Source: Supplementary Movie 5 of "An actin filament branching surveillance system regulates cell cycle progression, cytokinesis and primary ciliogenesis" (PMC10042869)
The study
The authors work with cultured human cells, mainly the non-transformed line hTERT-RPE1, and ask how OFD1, a protein of centrioles and the surrounding centriolar satellites, relates to branched actin filaments made by the Arp2/3 complex.

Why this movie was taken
It is the drug-treated member of a set of live recordings of OFD1 at the centrosome; companion movies show cells given only the solvent DMSO. RPE1 cells carrying a doxycycline-inducible EGFP-OFD1 were treated for 72 h with 0.1 ng/mL doxycycline, to switch on the tagged protein, and 120 µM CK-666, an inhibitor of Arp2/3-mediated actin branching. Green is EGFP-OFD1; actin and DNA are not labelled. Single panel, close-up view. A white arrowhead marks one green spot; the legend does not explain it. The printed clock runs from 0 to 90 s over 181 frames, so about 0.5 s per frame (inferred). Scale bar 500 nm. The microscope used for this movie is not clearly stated.

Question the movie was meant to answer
How do the EGFP-OFD1 spots behave over time, in shape, number and position relative to one another, when actin branching is inhibited?

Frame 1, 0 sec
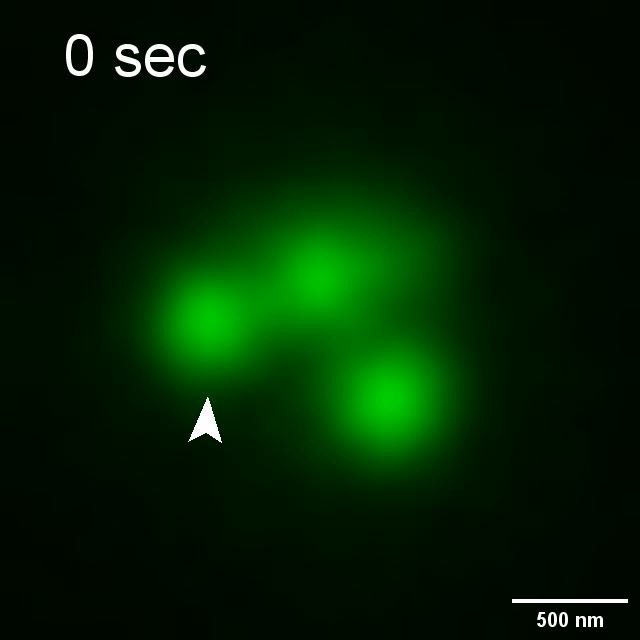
EGFP-OFD1 is concentrated in three main foci within less than a micrometre of one another, as expected for a protein that occupies both the centrosome and its surroundings. In other work, OFD1 sits at the distal ends of centrioles, where it controls their length and is needed for distal appendages, and in RPE1 cells it also decorates centriolar satellites (PMC9484695). Satellites are PCM1-based granules that move along microtubules and can fuse and split with one another and with the centrosome (PMC7326281). Arp2/3 nucleates branched actin at the centrosome too (PMC4802043), and that network could confine, push or remodel nearby granules. In this study's DMSO companions, neighbouring OFD1 foci merge in one cell and a focus splits in another, so this recording asks whether such events occur with Arp2/3 held inactive by CK-666. After 72 h of drug, we are seeing an adapted state, not an acute response.

The arrowed focus lies roughly 0.5 µm from its nearest neighbour, joined to it by weaker signal, and the third stands about 0.6 µm from that neighbour. A dim shoulder beside the middle focus suggests additional OFD1, perhaps satellites or out-of-focus material. Two foci could be the centriole pair and the other a satellite cluster, but without a centriole marker I cannot assign them. Each focus appears about 0.4 µm wide, so blur alone could make the bridge between neighbours.

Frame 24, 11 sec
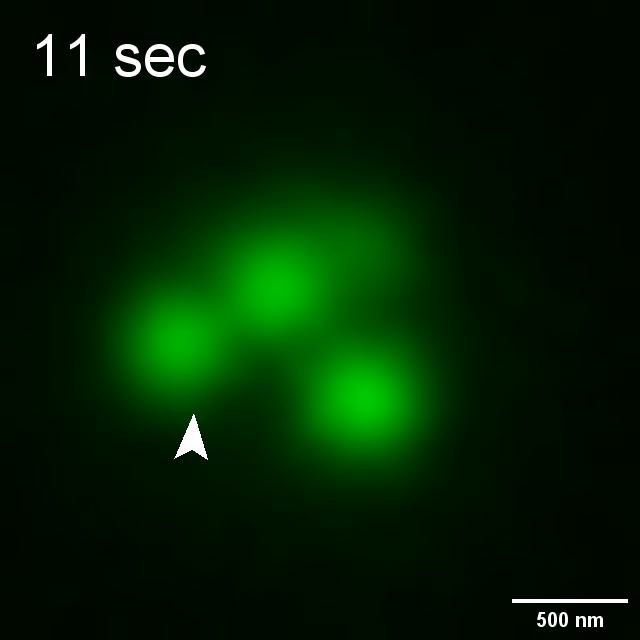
The OFD1 foci move as one linked assembly, with no sign of granules shuttling independently. All three persist, and the spacing between them changes by only a few tens of nanometres (arrowed focus to middle focus about 0.5 µm, middle to third about 0.6 µm). The trio as a whole rocks slowly one way until about 10 s, then swings back by roughly 15° within two seconds, ending displaced by about 0.1–0.2 µm. Stage drift can shift the group but cannot rotate it, so the swing is real motion of the assembly. Microtubules pushing or dynein pulling on the centrosome could cause it, but an object this small can also be turned by random jostling in the cytoplasm, and nothing here tells these apart.

Separately diffusing or motor-driven satellites should change their spacing. The shared motion therefore suggests that the foci are held by a common scaffold, even with branching inhibited, though it does not identify which are centriolar. The dim shoulder keeps its place beside the middle focus and stands out more at 11 s, so it is probably additional OFD1 rather than just blur. No focus clearly merges or splits.

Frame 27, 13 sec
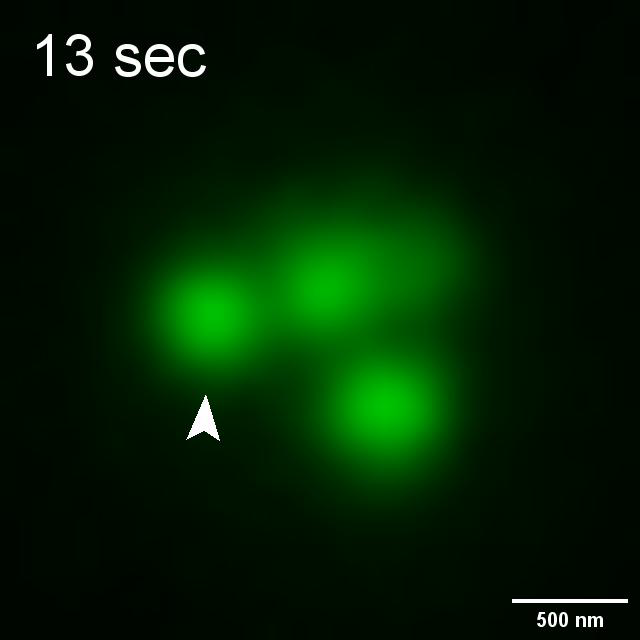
The OFD1 assembly turns again as a unit, by roughly 12–16° in about 1.5 s, while its centre moves about 0.15 µm. Most of the turn comes in the first half-second, and the later movement is mainly translation. A brief pull or release on the centrosome by microtubules and dynein could do this, as could random jostling; neither is labelled, and drift may contribute to the translation.

The arrowed and middle foci remain about 0.5 µm apart, and the middle and third about 0.6 µm. The dim shoulder swings through a similar angle about the middle focus. That strengthens the view that it is a fourth OFD1 deposit on the same scaffold rather than a passing satellite.

The middle focus dims slightly and blends into this shoulder as the arrowed focus brightens. Tilting through the focal plane would explain that more simply than OFD1 exchanging between foci in a second. No focus splits, fuses or leaves.

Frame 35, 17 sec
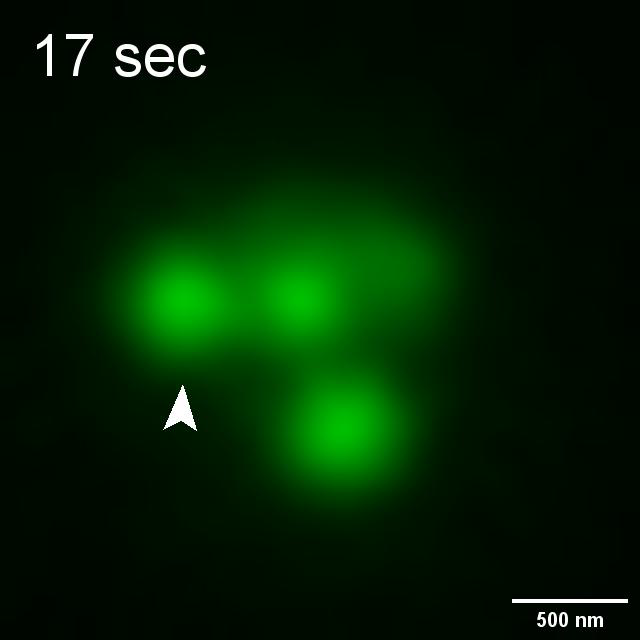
The OFD1 assembly keeps its overall arrangement but turns again, by about 10°, while shifting roughly 0.15 µm. The two arms do not turn together in time: the arrowed arm eases round steadily, whereas the third holds its orientation until about 15–16 s and then catches up by 17 s. The angle between them therefore opens within the first second or so, by roughly 5–10°, and stays open. The foci remain about 0.5 µm (arrowed to middle) and 0.6 µm (middle to third) apart. The linkage may have slight give, although tilt in depth would look the same, and microtubule forces or random jostling could drive either.

The middle focus regains brightness and stands clear of the weaker OFD1 beside it. This recovery within seconds supports tilting or refocusing over OFD1 loss.

That weaker OFD1 now forms a broad arc behind the middle focus and does not clearly follow the turn. It may be a diffuse or out-of-focus satellite population, so my earlier reading of a discrete fourth deposit fixed to the scaffold was too firm.

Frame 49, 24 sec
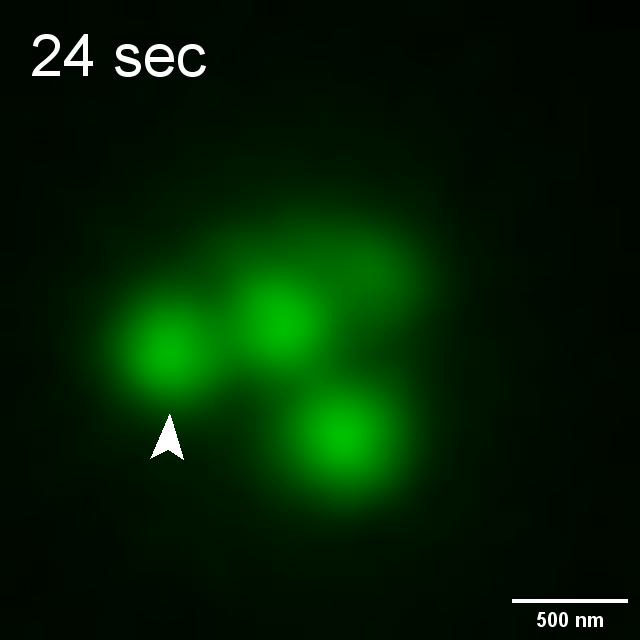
The OFD1 assembly turns again as a unit, but more gradually than before. After a slight opposite turn until 18 s, it rotates roughly 15° in two steps, one by about 20 s and another after 23 s. The third focus ends almost where it began, while the middle and arrowed foci move about 0.14 and 0.23 µm. The assembly therefore seems to pivot near the third focus, perhaps because it is better anchored, although drift added to rotation could look the same.

The arrowed and middle foci stay about 0.5 µm apart and the angle between the arms barely changes, so the linkage still behaves as nearly rigid without branched actin. The middle-to-third spacing shortens slightly, from 0.60 to 0.55 µm, which tilt in depth or a little give could explain.

The weaker OFD1 turns about the middle focus by a similar amount, so at least its outer part probably is attached; my last note moved too far from that reading. No focus splits or fuses.

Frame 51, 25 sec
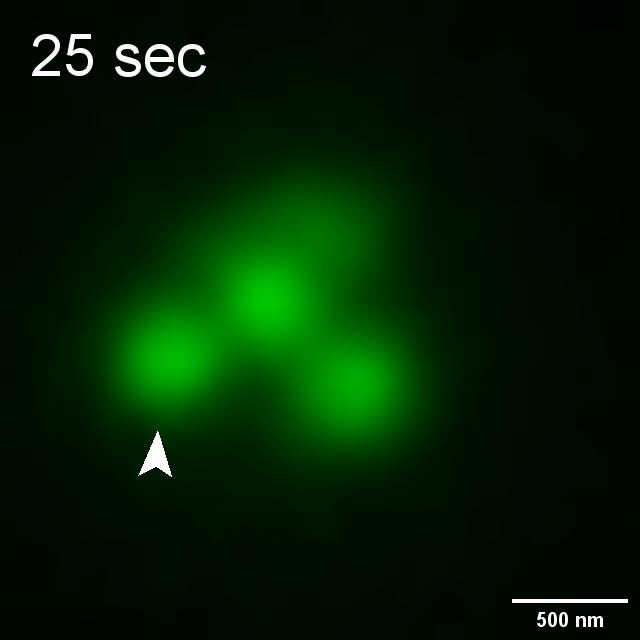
The OFD1 assembly makes another quick turn, about 17° in roughly one second, with the larger share in the first half-second. Both arms rotate by nearly the same amount and the angle between them is preserved, so the linkage still transmits the turn almost rigidly with branching inhibited. The arrowed and middle foci stay 0.5 µm apart, while the middle-to-third distance, about 0.55 µm, shortens too little to show a real change.

This time the arrowed focus ends within a few tens of nanometres of its start, while the third swings about 0.2 µm. That weakens my suggestion that the third focus is better anchored: the apparent pivot shifts, as expected if the whole assembly is turned and displaced, whether by changing microtubule forces or by random jostling, perhaps with some drift.

The weaker OFD1 swings the same way around the middle focus, by about 20°, and draws closer to it. It is probably attached, perhaps at another depth. The third focus dims slightly, which tilt or defocus could explain.

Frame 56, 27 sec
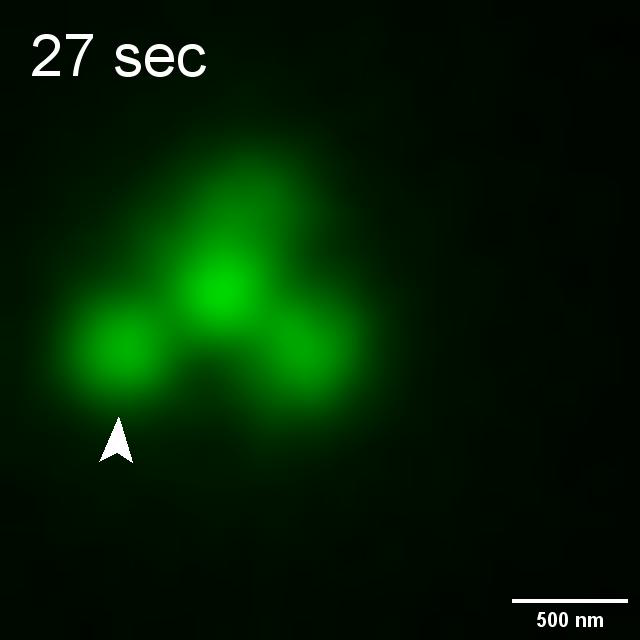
The OFD1 assembly turns one way and then partly recoils: both arms rotate about 13° by 26–27 s, fastest at first, then swing back in about half a second as the whole group shifts by more than 0.1 µm. The arrowed arm regains its starting orientation, while the third arm recovers only about half its turn. At the peak, near 26.5 s, both arms stand about 45° from their 18 s orientation, so the recent turns have added up in one direction. Force building and releasing on the centrosome could do this, but so could random rotation; drift may add to the shift.

The arrowed and middle foci stay 0.5 µm apart, but the third draws in from about 0.55 to 0.45 µm, and for about half a second near 27 s it is a shoulder on the middle focus without a clear gap. It was 0.60 µm at the start, so I was too quick to dismiss the earlier shortening. Its dimming makes tilt in depth the simplest explanation, but a looser link to the third focus now deserves consideration.

The weaker OFD1 turns further than the arms and recoils with them, supporting attachment. It brightens as the middle focus does, probably coming into focus. No focus splits, and the two foci are still told apart at 27 s, so this is close approach rather than fusion.

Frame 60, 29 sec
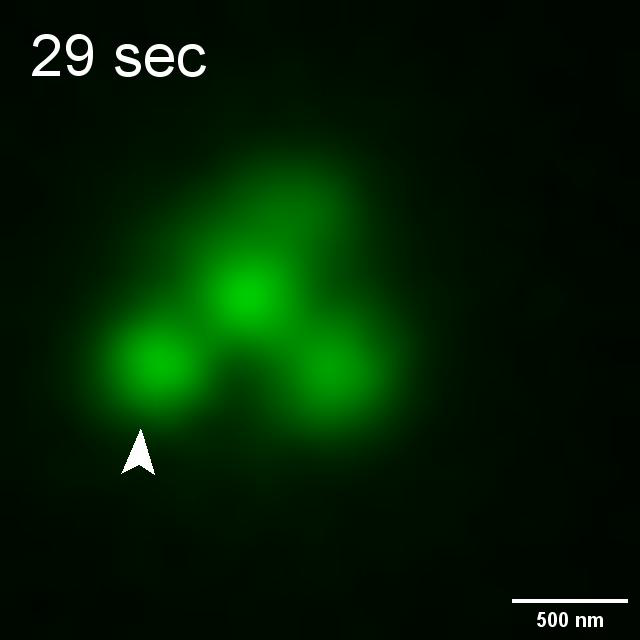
The OFD1 assembly changes shape slightly this time instead of turning as one piece. In the first half-second the third focus swings about 6° around the middle one and moves clear of it again, their spacing recovering from 0.45 to about 0.5 µm. The weaker OFD1 turns the same way by roughly 10–20°, while the arrowed arm hardly moves. The arrowed arm then turns about 5° in the opposite sense over the following second, so the angle between the arms closes by about 10°.

A rigid body turning in the image plane cannot do this; my "nearly rigid" description needs softening to allow flexible links or tilt in depth. The return of the spacing shows that the earlier close approach was reversible, which fits tilt or elastic give, not fusion or progressive gathering of the foci. The arrowed focus brightens as the middle one dims slightly, which favours some tilt.

The group first shifts one way, then reverses and ends about 0.15 µm away, so drift, microtubule forces or random motion still displace it. All three foci remain separate.

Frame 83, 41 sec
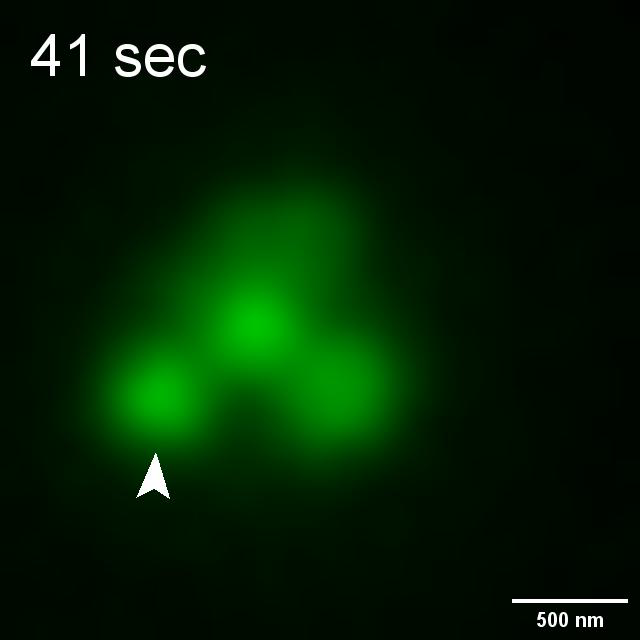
The OFD1 assembly enters a calmer phase: over 12 s its arms wander within about 10° and end close to where they began, without the sustained 10–17° turns seen earlier. The one quick exception is a swing of roughly 10° by the third arm alone at about 34 s, undone within a second or so. The group shifts one way by about 0.15 µm until 33 s, then moves back past its start, mainly after 35 s. Slow shifting of the centrosome or drift could do this, so it says little about force.

The arrowed and middle foci stay about 0.5 µm apart, whereas the third wavers between roughly 0.46 and 0.54 µm from the middle, without a trend. The angle between the arms hovers around 100–105°, apart from the brief closure at 34 s. Such reversibility favours elastic give or tilt over reorganisation. The arrowed–middle link may be firmer, but tilt about their shared axis would also spare their spacing.

The weaker OFD1 keeps its place beyond the middle focus, further supporting attachment. With branching inhibited, the foci neither disperse nor coalesce.

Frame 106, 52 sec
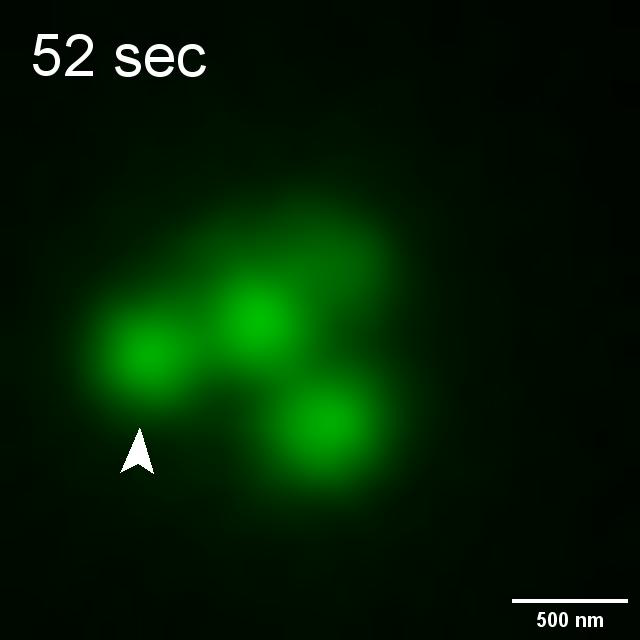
The calm ends: the OFD1 assembly turns by nearly 20°, back the other way from its large turn before 27 s. It turns a few degrees further by 43 s, then the arrowed arm swings back 10–15° by 45–46 s, pauses, and moves a further 5–10° after 50 s. The third arm lags and turns more evenly between 44 and 51 s. The arrowed arm ends about 19° from its 41 s orientation and the third arm about 18°. Steps with pauses could reflect intermittent microtubule or motor forces on the centrosome, or simply random rotation; neither source is labelled. The middle focus moves only a few tens of nanometres, so the pivot has shifted again.

The arrowed and middle foci stay about 0.5 µm apart. The third first draws in to about 0.43–0.45 µm at 45–46 s, briefly blending into the middle focus, then moves out to about 0.55 µm as it brightens. Earlier it dimmed as that spacing shortened, so this reverse pairing favours tilt in depth over the looser link I raised, without excluding it. The close approach reverses within a second or two, so it is not a fusion.

The weaker OFD1 swings the same way, roughly 25°, supporting its attachment. With branching inhibited, all three foci remain distinct at the end.

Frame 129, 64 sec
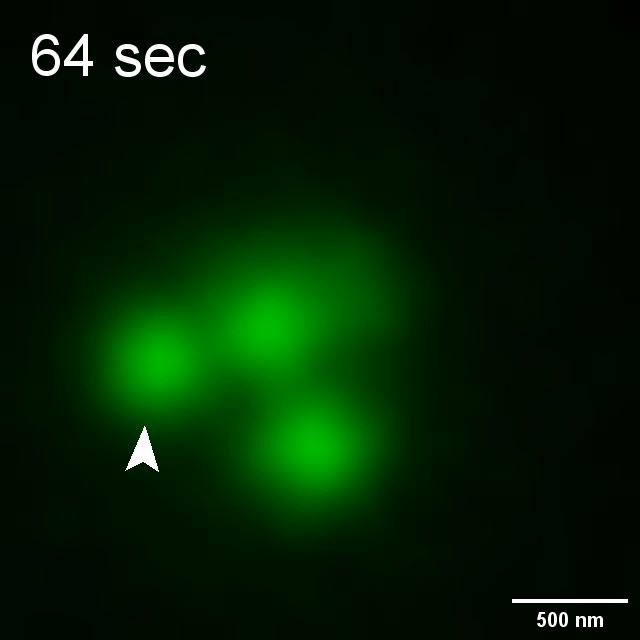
The OFD1 assembly bends here instead of rocking as a whole. The third focus swings about 12° around the middle one, edging over by roughly 5° until 58 s, pausing, then moving mostly between 62 and 64 s. The arrowed arm only wavers by a few degrees and ends where it began, so the angle between the arms closes from about 105° to 92°.

The middle-to-third spacing holds near 0.55 µm and the third focus stays bright, unlike the shortening and dimming seen earlier. A rigid group tilting in depth could still produce this, but a hinge-like link to the third focus now fits better; my last note leaned too far toward tilt. Loosely tethered centrioles could flex this way, as could a centriole and a satellite cluster.

The weaker OFD1 shifts the same way by roughly 15° but fades, probably out of focus. With branching inhibited, the foci still neither disperse nor fuse.

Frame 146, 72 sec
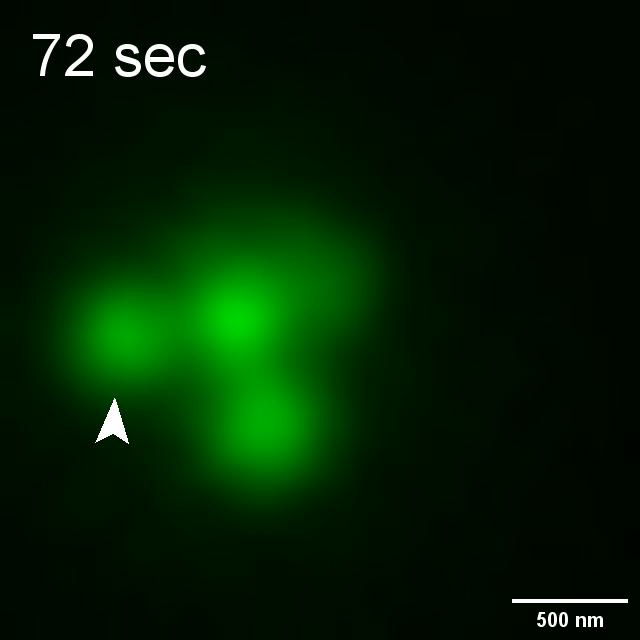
The OFD1 assembly flexes slightly, then makes another abrupt turn. By 67 s the arrowed arm has swung about 8° while the third arm barely responds, closing the angle between them to roughly 86°; by 69 s the angle is back near 91°. That reversible bend fits a springy link, though tilt could mimic it. Most of the change comes between 71 and 72 s, when the arrowed arm turns back by about 15° and the third by about 6–8° as the group shifts 0.15 µm or more. This resembles the earlier quick turns, so another brief microtubule pull or release is possible, as is random jostling, with drift adding to the shift.

The middle-to-third spacing shortens from about 0.57 to 0.5 µm, mostly after 69 s, and the third focus dims while the middle one brightens. Shortening and dimming are paired again, so tilt in depth probably contributes alongside any hinge. The weaker OFD1 turns with the final swing and becomes clearer again, so its fading by 64 s was defocus rather than loss. With branching inhibited, signal overlap between the middle and third foci grows, but no fusion is evident.

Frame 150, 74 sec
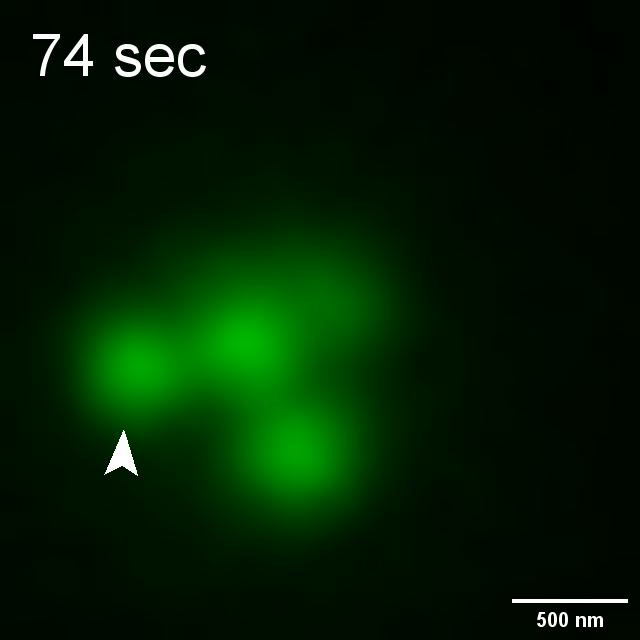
The OFD1 assembly opens like a hinge while it shifts. The third focus swings about 11° around the middle one, mostly in steps around 73 s and at 74 s. The arrowed arm turns the same way, nets only about 4° and wavers on the way, so the angle between the arms reopens from about 94° to 101°. The whole group also moves by 0.1–0.2 µm, as further microtubule forces or drift could produce.

The arrowed and middle foci remain about 0.5 µm apart, while the third moves out from roughly 0.48 to 0.52 µm. The overlap I noted between the middle and third foci eases, so it was crowding or blur, not the start of fusion. The third focus does not brighten as the spacing recovers, unlike earlier pairings, which mildly favours a flexible link over tilt alone. The middle focus dims, probably through defocus. The weaker OFD1 shifts with the group but does not clearly turn, so its attachment may be loose.

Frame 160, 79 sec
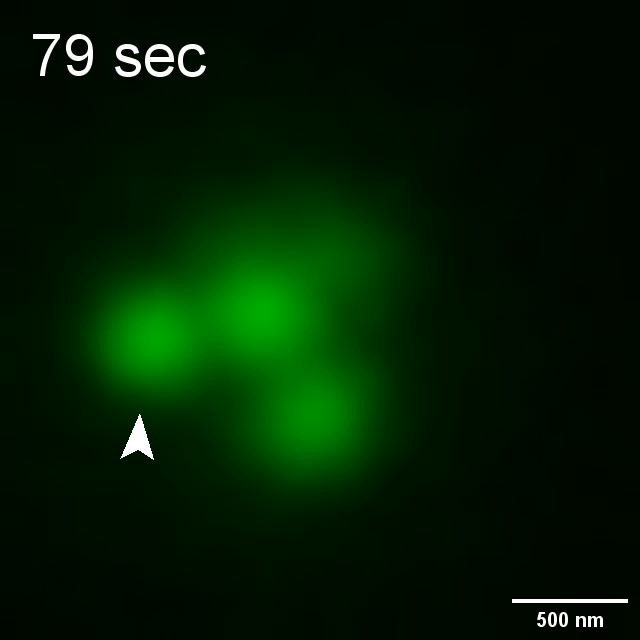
The OFD1 assembly goes back to rocking as one piece, then moves bodily with almost no net turn. Both arms turn about 4–5° by 75–77 s and swing back about 7–8° by 78 s. The angle between them stays near 100°, so whatever hinge-like give it has is not being used here. Small opposing microtubule forces could produce such a rock, though this is a guess and the turns are close to the measurement limit.

Between 78 and 79 s the whole group jumps about 0.12 µm, while its arms keep their orientations to within a few degrees. A move without clear rotation fits drift or displacement of the whole centrosome, and says little about forces within the assembly.

The arrowed and middle foci stay about 0.5 µm apart, as do the middle and third. The third focus and the weaker OFD1 dim with the jump, most simply by defocusing. With branching inhibited, no focus splits, fuses or leaves.

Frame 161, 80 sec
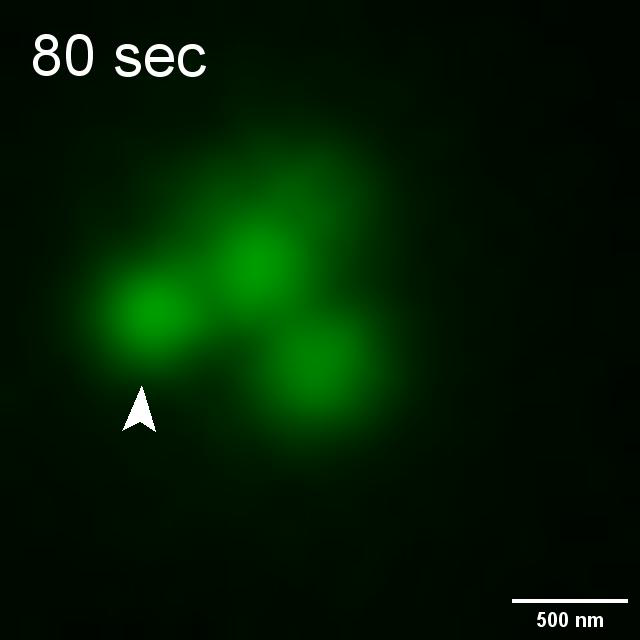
The OFD1 assembly turns abruptly again, about a second after moving bodily with its orientation held. The arrowed arm rotates roughly 10° and the third arm about 4° in the same direction, as the middle and third foci move about 0.2 µm and the arrowed focus only about 0.12 µm. Drift alone would carry all three equally, so the assembly was probably turned as well as displaced; a brief microtubule pull or release, or random jostling, could do it.

The angle between the arms closes from about 101° to 94°, while both spacings stay near 0.5 µm. A hinge-like link or tilt in depth could produce this small change, which is close to the measurement limit.

The weaker OFD1 swings the same way around the middle focus by roughly 20–25°, again farther than the arms. That favours loose attachment and counters the doubt raised at 74 s. The middle and third foci dim, and the third looks broader, probably from defocus. With branching inhibited, all three remain separate.

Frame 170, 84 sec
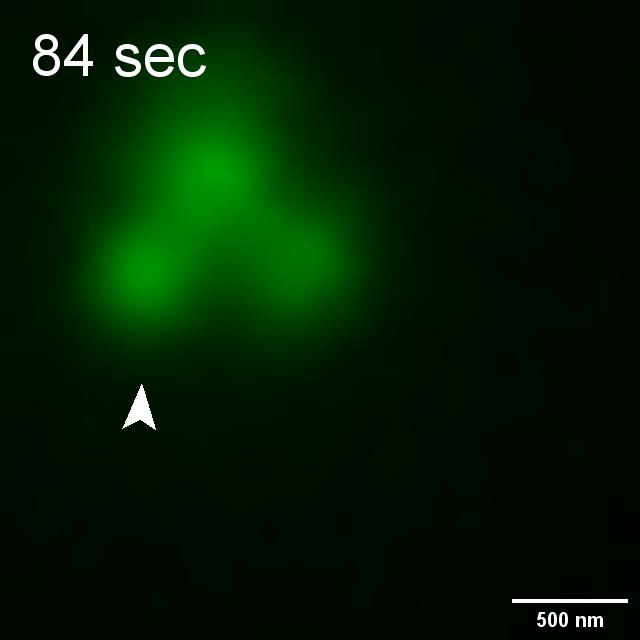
The OFD1 assembly makes another large turn while closing like a hinge. The arrowed arm rotates about 30° and the third arm about 14–17° in the same direction. About a third of the arrowed arm's turn comes within the first second and the rest builds steadily until about 84 s, whereas the third arm has nearly finished by 82 s. With the swing that began just before 80 s, the arrowed arm has now turned about 40° and the third only about 20°, unlike the 18–27 s turn, when both moved about 45°. The middle and third foci travel over 0.4 µm but the arrowed focus under 0.2 µm, so drift alone cannot explain this. Sustained microtubule or motor forces on the centrosome could, but nothing labels them. A last jump of about 0.13 µm is mostly translation, where drift could contribute.

The angle between the arms narrows from about 94° to 80°, the tightest seen, while both spacings stay at about 0.5–0.57 µm. Tilt in depth would more easily shorten an arm, so this favours a flexible link. The weaker OFD1 swings the same way as the arrowed arm, supporting attachment, but is now too faint and smeared to measure well. The third focus dims and looks distorted as total EGFP signal drops by several per cent, which points to the assembly moving out of focus; no split is seen.

